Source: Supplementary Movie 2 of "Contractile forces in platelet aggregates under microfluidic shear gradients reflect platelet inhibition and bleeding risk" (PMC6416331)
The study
The authors push human whole blood through a silicone (PDMS) microchannel holding rigid blocks, each paired with a flexible post. Surfaces are coated with collagen and von Willebrand factor so that platelets can attach. Bending of the post is used to calculate force.

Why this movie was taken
It is part of the basic description of the assay, with no inhibitor mentioned. Blood was collected in heparin tubes and incubated with fluo-3 (green, brighter when intracellular calcium rises). The block (rounded rectangle) and the post (small disc) are stained with DiI (orange-red); faint DiI bleed-through can make them visible in the calcium channel. Grey is apparently phase contrast. Single panel, 60x objective, 37 °C. Wall shear rate is 8000 per second for this set of experiments; flow direction is not marked. Fluo-3 and DiI images were taken alternately at 0.2 Hz (about 5 s apart); the printed clock runs from 0.07 to 181.01 s. Scale bar 25 µm.

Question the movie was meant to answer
Does calcium inside platelets at the sensor change during blood flow, where and when, and how does any change relate in time to the position of the post?

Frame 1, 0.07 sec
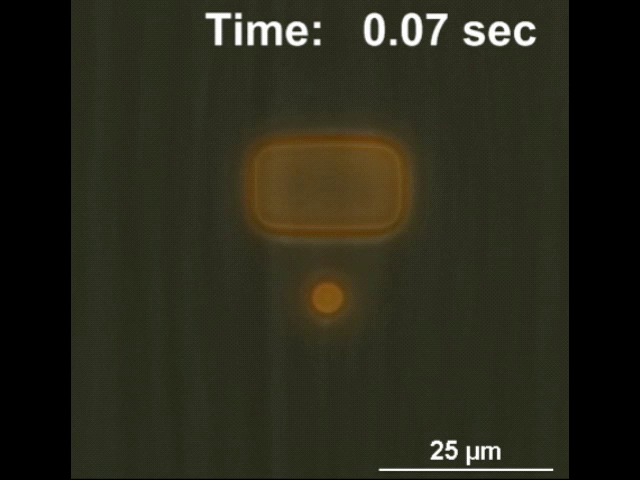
The system is an early platelet plug forming under arterial-type, high-shear flow. Platelets in whole blood meet a rigid block and a flexible post coated with collagen and von Willebrand factor (VWF). From other work, at shear near 8000 per second platelets are first caught by GPIb binding to stretched VWF. Collagen then signals through GPVI, releasing stored calcium and opening calcium entry. That calcium helps activate integrin αIIbβ3, which binds platelets to one another, and drives myosin through calmodulin and myosin light-chain kinase. An aggregate spanning block and post could therefore pull the post toward the block, although drag on the post and plug can also bend it. The experiment asks whether and where fluo-3 reports a calcium rise, and whether it precedes post movement. Because fluo-3 is read at one wavelength, more platelets piling up could also brighten the signal.

At 0.07 s the sensor appears bare: no attached platelet or fluo-3-bright cell is discernible, and the gap of roughly 6–7 µm, a few platelet diameters, is unbridged. The glow hugging both structures is DiI, not calcium. Faint streaks along the block–post axis probably come from blood cells moving too fast to resolve. This post position serves as the baseline.

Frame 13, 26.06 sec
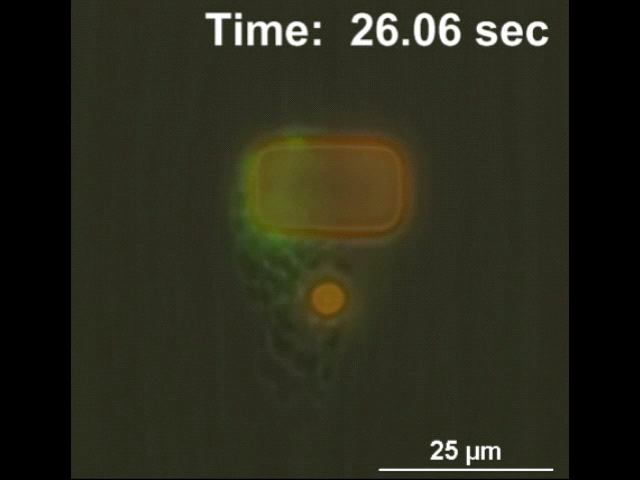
Platelets have begun to plug the sensor. After about 11 s with no discernible attachment, fluo-3 first appears faintly at 16 s, at spots on the block and beside the gap. By 21 s a granular aggregate extends from one block corner alongside the post. By 26 s it tapers past the post, suggesting that flow runs from block to post and that platelets collect in the sheltered wake. The one-sidedness probably reflects chance first captures that then recruit neighbours.

Fluo-3 is now brightest in platelets along the block's side and post-facing corner, whereas the tail is plainly populated but dim. Piling up alone therefore explains the pattern poorly. Block-contacting cells probably have higher calcium through collagen–GPVI signalling, although a thicker layer there could contribute. In other high-shear studies, newly recruited platelets can hold loosely with little calcium.

The post has not measurably moved, so calcium signalling has started before any detectable pull; the aggregate may still be too loose to transmit force.

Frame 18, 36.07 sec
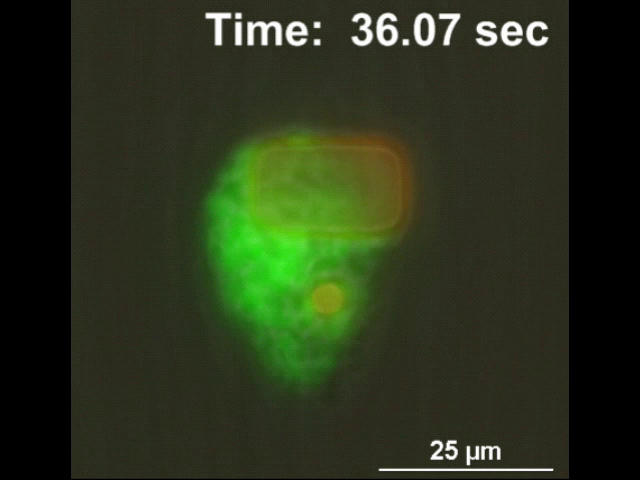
Calcium signalling has spread from the block-side platelets through nearly the whole plug. At 31 s fluo-3 had brightened strongly along the block's side and post-facing corner, while the tail past the post stayed dim. By 36 s the tail is bright too. Its platelets were already there at 26 s and the tail has not lengthened, so most of this rise is probably calcium within resident cells, although the plug has also widened by about 4 µm on the block's side.

The signal covered about 15 µm within one 5 s interval. Probably, collagen-activated platelets released ADP and thromboxane A2, which acted on neighbours and were retained in the sheltered plug. Later-arriving platelets responding on their own delay could look similar. Heparin makes thrombin a less likely driver.

Platelets now surround the post and bridge the gap, more dimly on the far side. Yet the post remains at baseline, so widespread calcium elevation precedes detectable pull; myosin activation and tightening of platelet contacts probably still lag.

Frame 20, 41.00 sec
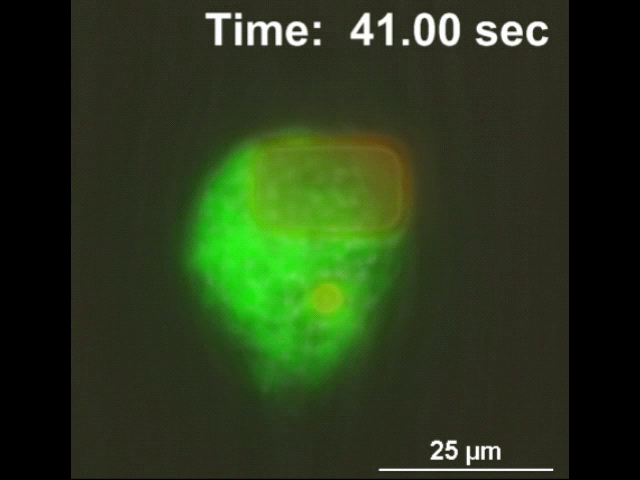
The plug is growing and signalling together, and the first hint of a pull on the post appears. Fluo-3 brightens further in the resident platelets, most clearly around and just downstream of the post, which looked patchy and dimmer 5 s earlier. Calcium there is probably still rising, although a thicker layer would also add signal.

The plug has bulged about 3 µm, roughly one platelet diameter, farther out from the block's side, and those outer cells are already bright. They sit away from the coated block, so direct collagen contact is unlikely to be their trigger. This fits ADP and thromboxane A2 from inner platelets activating arrivals within seconds, but bright cells pushed outward would look the same. Platelets also now fill more of the far side of the gap, where fluo-3 stays lower, probably because they are recent or sparse. The tail has barely lengthened.

The post now lies about 0.2 µm closer to the block than at the start, small but well beyond the 0.03 µm scatter before platelets bridged the gap. Blood cells are still too fast to resolve, so the shift opposes strong flow. Probably the bridging platelets have begun to contract, about 10 s after the strong block-side calcium rise.

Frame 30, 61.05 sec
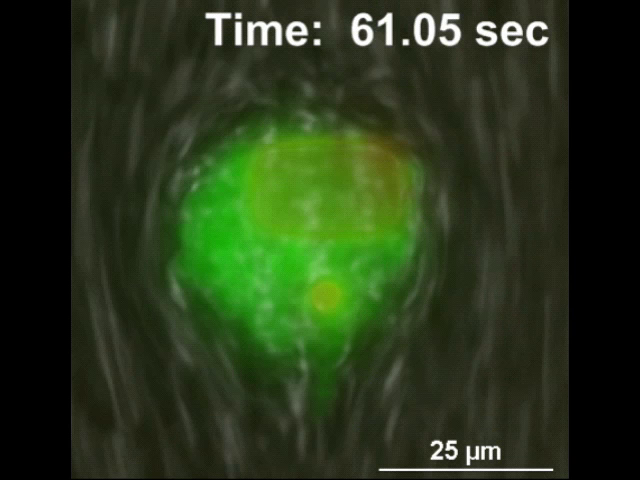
The plug has passed its calcium peak while its pull on the post grows. Through 46 s, fluo-3 stays bright and platelets fill in around the far side of the gap and beside the block, so the early one-sidedness fades. From 51 s, fluo-3 falls throughout the plug while platelets remain in place, so loss of cells does not explain most of it. Platelets are probably pumping calcium into stores and out across the plasma membrane faster than it enters, although dye bleaching or leakage could contribute. DiI in the block stays steady, so blood cells shading the light path are a weaker explanation.

The old tail has shortened by several micrometres, through compaction or shedding, and a thin, dim strand now trails the post, supporting block-to-post flow. Blood-cell streaks first emerge at 51 s and are distinct by 56 s, curving around the plug: the plug diverts flow, and the blood has begun to slow.

The post lies about 0.35 µm closer to the block at 46 s and about 0.55 µm closer by 61 s. The earlier part of this upstream movement came before visible slowing, so weaker drag does not readily explain it. It fits platelet contraction that starts near the calcium peak and continues as calcium falls.

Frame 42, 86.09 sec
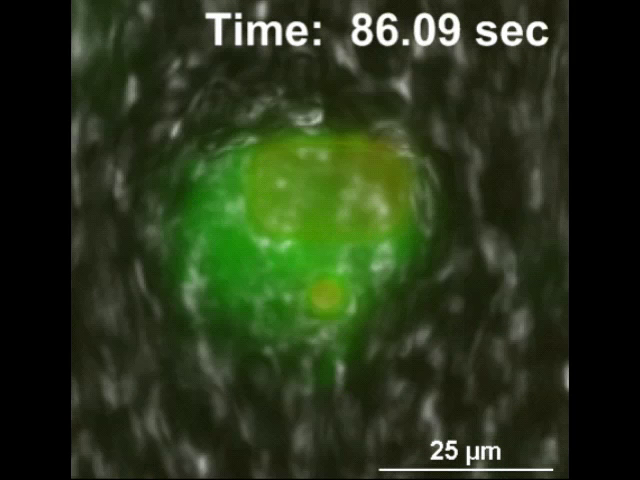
Blood flow keeps slowing, calcium in the plug keeps declining, and the post keeps approaching the block. Blood-cell streaks, already visible by 56 s, shorten further, and by 86 s many cells appear as short smears, with some outlines resolved just upstream of the block. The shear rate here is therefore probably well below the nominal 8000 per second. Plugs elsewhere in the channel probably add resistance, as one plug this small is unlikely to slow the whole field.

Fluo-3 dims further across the populated plug, especially at its outer and downstream margins, and persists best beside the block and in the gap. Slower flow should wash away less ADP and thromboxane, so the fall probably reflects calcium pumping and receptor desensitization, though bleaching remains a possible contributor. Overlying blood cells are a weaker one, as DiI in the block does not dim with it. The trailing strand has shortened by about 4 µm, but the main plug has barely shrunk.

The post is now about 0.85 µm closer to the block than at the start, roughly 0.3 µm more than at 61 s. Platelet contraction probably continues, but weaker drag would also let the post relax upstream, so this later part of the movement need not be platelet pull alone.

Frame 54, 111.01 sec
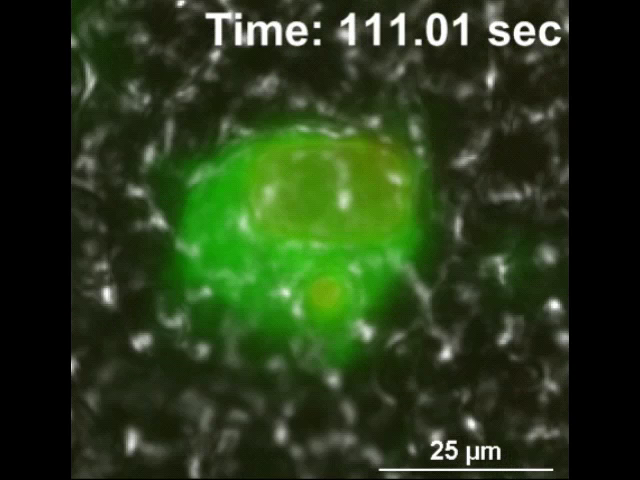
Flow has become very slow, and fluo-3 in the plug has rebounded. Blood-cell smears shorten through 101 s, and by 106–111 s most cells appear as compact or curved outlines with little streaking, consistent with resistance building elsewhere in the channel. The cells still change completely between images 5 s apart, so blood has not visibly stopped. Fluo-3 is lowest at 91–101 s, then brightens by 106 s and further by 111 s, beside the block, in the gap and around the post.

Resident platelets probably raise calcium again as ADP and thromboxane accumulate in poorly washed blood. DiI in the block stays steady through the dip and rebound, so a change in light lost to red cells is less likely. The recovery argues against bleaching, dye loss or lasting receptor desensitization as the main cause of the earlier fall. A fluo-3 rim also appears along the block's upstream face, where platelets have probably been retained as drag weakened.

The dim downstream fringe recedes and the trailing strand shortens by about 2 µm, by compaction or shedding. The post holds near 0.85 µm closer to the block through 101 s, then reaches about 1 µm by 111 s. It may have resumed its approach as calcium rose, but the step barely exceeds the scatter.

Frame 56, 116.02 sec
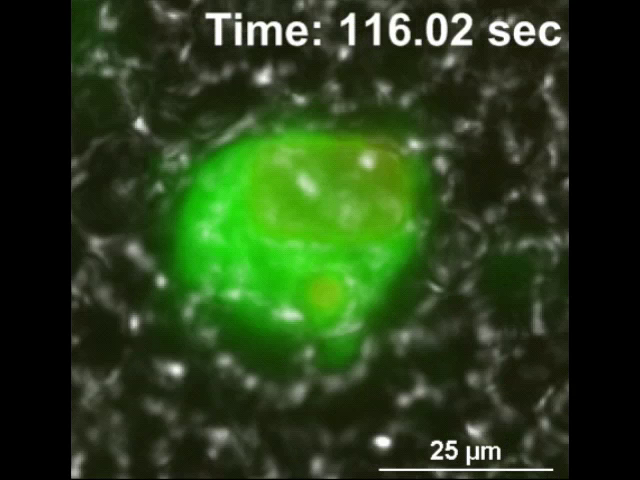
The second calcium rise is accelerating through the whole plug. In one 5 s interval, fluo-3 brightens strongly in platelets beside the block, across the gap and around the post, while the plug's footprint barely changes. Most of the rise is therefore probably in resident cells rather than from new recruitment. Blood cells were already almost unstreaked and look similar now, so a change in red-cell shading has become a weaker explanation for so large and broad a gain.

In slowly moving blood, ADP and thromboxane A2 released by each platelet probably linger near its neighbours, so release and calcium entry reinforce each other almost in step across the plug. Signal over the block also rises unevenly, from platelets on its surface or from out-of-focus light. The far upstream corner stays dim, probably because few platelets sit there.

The plug's margin looks smoother and more sharply bounded, which could be early tightening or simply brighter edge cells. The short trailing strand persists. The post is about 1.1 µm closer to the block than at the start; its shift in this single interval is within the 0.1–0.15 µm scatter, so the frames cannot tell whether the renewed calcium is already adding pull.

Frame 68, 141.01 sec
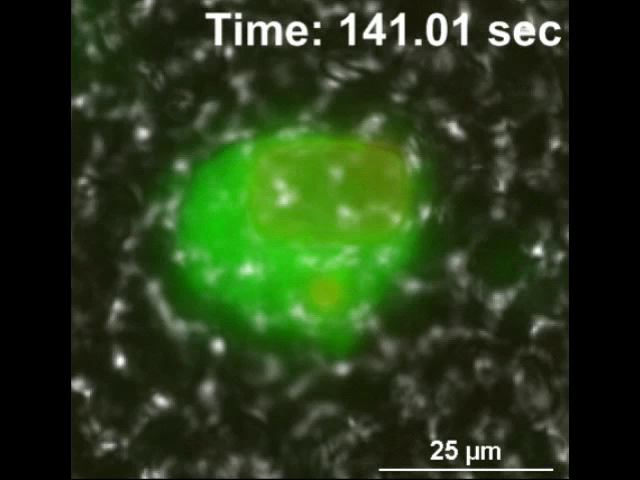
The second calcium rise has peaked and is slowly reversing across the plug. Fluo-3 stays near its maximum through about 121 s, then fades gradually to 141 s beside the block, across the gap and around the post, although it still looks brighter than in the trough near 91–101 s. The platelets remain in place, so lost cells explain little of this.

Blood cells still show compact outlines with little streaking, so faster washout of ADP and thromboxane A2 is an unlikely cause. More probably, calcium pumps now outpace release and entry as stores empty and P2Y1 receptors desensitize, with bleaching a possible minor contributor. This fall is broadly even, whereas the first was strongest at the outer and downstream margins, which fits platelets sharing a poorly mixed chemical environment.

The trailing strand draws in by roughly 1–2 µm, possibly through compaction, but the main footprint is nearly unchanged. The post continues toward the block, from about 1.1 µm closer than at the start at 116–121 s to about 1.4 µm by 141 s. Streaking changes little, so further loss of drag is a weaker explanation than before. Platelet contraction probably continues after this calcium peak too, though scatter is near 0.1 µm.

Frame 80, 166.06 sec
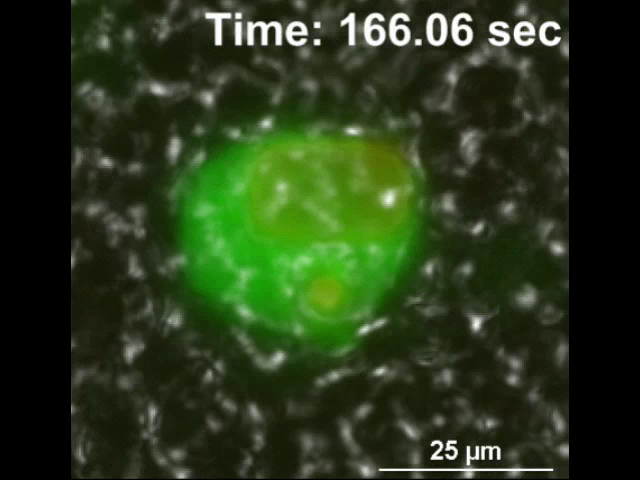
Platelets in the plug keep bringing calcium down slowly after the second peak. Fluo-3 fades modestly from 141 to 166 s, staying strongest beside the block and downstream of it and looking more muted around the post, with no new rise. The platelet mass stays in place and blood cells remain nearly unstreaked, so neither shedding nor renewed washout explains much of this. Calcium clearance probably still slightly outpaces entry, while retained ADP and thromboxane A2 may keep the decline shallow; bleaching or overlying blood cells could also contribute.

Blood is moving slowly but has not stopped: at 146 s a smooth, cell-free pocket, probably plasma, lies just downstream of the plug, and by 151 s blood cells fill that space again.

The plug's footprint changes little. The short trailing strand is blunted into the downstream margin at times and reappears at others, as cells cross it or edge signal varies, so its outline gives no firm sign of tightening αIIbβ3-linked contacts.

The post stays about 1.4–1.5 µm closer to the block than at the start. Any further approach over these 25 s is near the 0.1 µm scatter, so pull is being held or rising only slowly while calcium declines.

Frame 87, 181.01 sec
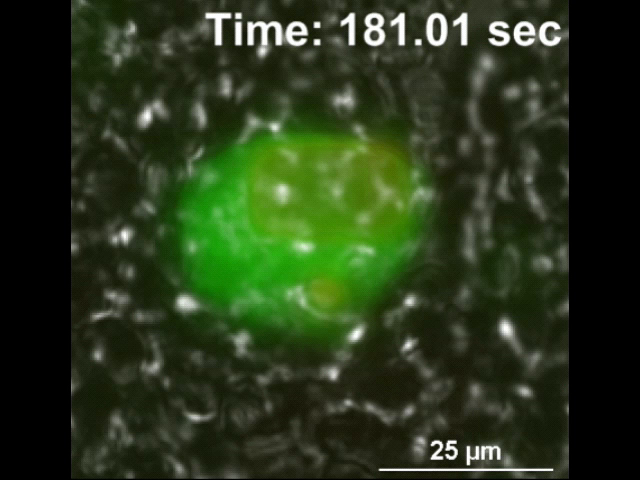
The plug ends the movie still populated, with calcium in slow, shallow decline. Fluo-3 stays strongest in platelets beside the block and is dimmer around and downstream of the post, with no third rise. The downstream margin tapers to a point at 171–176 s and looks blunt and dim at 181 s, and it retreats by about 2–3 µm over the last 15 s. This could be compaction or loss of the last trailing cells, although dimming edge cells and overlying blood cells also reshape it.

Blood is creeping rather than stopped: another cell-free pocket, probably plasma, appears beside the plug at 176 s and is replaced by packed cells, some in rows, by 181 s. At such low shear, red cells are known to stack into rouleaux, leaving plasma gaps.

The post ends about 1.5 µm closer to the block than it began, with the last position less certain because blood cells partly overlie it. The plug therefore still holds the post displaced while calcium falls. Sustained myosin activity or already tightened αIIbβ3 contacts would fit, as would a contribution from lost drag.

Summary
Platelets from fast-flowing blood attach to the collagen/VWF-coated block and post, signal through calcium, build a plug bridging them and probably contract. In other work, GPIb–VWF capture is followed by collagen–GPVI signalling, αIIbβ3 cohesion and myosin contraction. Here, the sensor is bare until about 11 s, and a one-sided aggregate appears from 16–26 s. Fluo-3 is brightest in block-side platelets, brightens strongly there at 31 s, spreads through the populated tail by 36 s and peaks at 41–46 s. It then falls while platelets remain, reaching its low at 91–101 s. Blood flow visibly slows from about 51 s and is very slow by 106–111 s, probably because of resistance elsewhere, though it never visibly stops. Fluo-3 rises again across the plug from 106 to 121 s, then slowly declines to 181 s.

The post moves steadily toward the block: no detectable shift through 31 s, about 0.2 µm at 41 s, 0.35 µm at 46 s, 0.55 µm at 61 s, 0.85 µm at 86 s, 1 µm at 111 s, 1.4 µm at 141 s and about 1.5 µm at the end.

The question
Largely answered for timing. Fluo-3 does change in platelets at the sensor: first on the block's side and post-facing corner (16–31 s), then around the post and through the tail (36–41 s), with a fall from 51 s and a broad second rise at 106–121 s. The post starts toward the block at about 41 s, some 10 s after the strong block-side rise, and continues as calcium falls. Its first movement comes while blood cells are still too fast to resolve, so loss of drag does not readily explain it. In the paper's first movie the post also moves about 0.8 µm toward its block while flow stays fast through 140 s. The order fits calcium triggering slower contraction. It does not prove it: weaker drag may add to the later movement, this movie has no inhibitor, and fluo-3 brightness partly depends on plug thickness.

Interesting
First, the second calcium rise follows the great slowing of flow. Poor washout of ADP and thromboxane A2 could re-excite resident platelets. Timing supports this moderately; DiI in the block stays steady throughout, which makes red-cell shading a weaker explanation. In other work, clots contract after flow is stopped, and blocking ADP and thromboxane reduces that contraction [PMC9192180]. Stop and restart flow deliberately, with apyrase or P2Y1/P2Y12 blockers and aspirin, using a ratiometric calcium dye.

Second, tail platelets are dim at 26 s but bright by 36 s without tail lengthening. Loosely held platelets may be activated by block-side neighbours. I am fairly sure resident cells brighten, less sure that a signal travels. Image faster with sparsely labelled platelets, and block ADP or thromboxane signalling.

Third, the post keeps approaching the block as calcium declines, seems to pause near the calcium low (86–101 s) and moves on during and after the second rise. Myosin may stay active after the calcium peak, as Rho kinase is thought to restrain the phosphatase that switches it off [PMC4512995], or αIIbβ3 contacts may tighten. The approach itself is clear; the pause is close to the 0.1 µm scatter, and the post is partly obscured late. Track it against the block with DiI alone, with and without blebbistatin or a Rho-kinase inhibitor, at controlled flow.

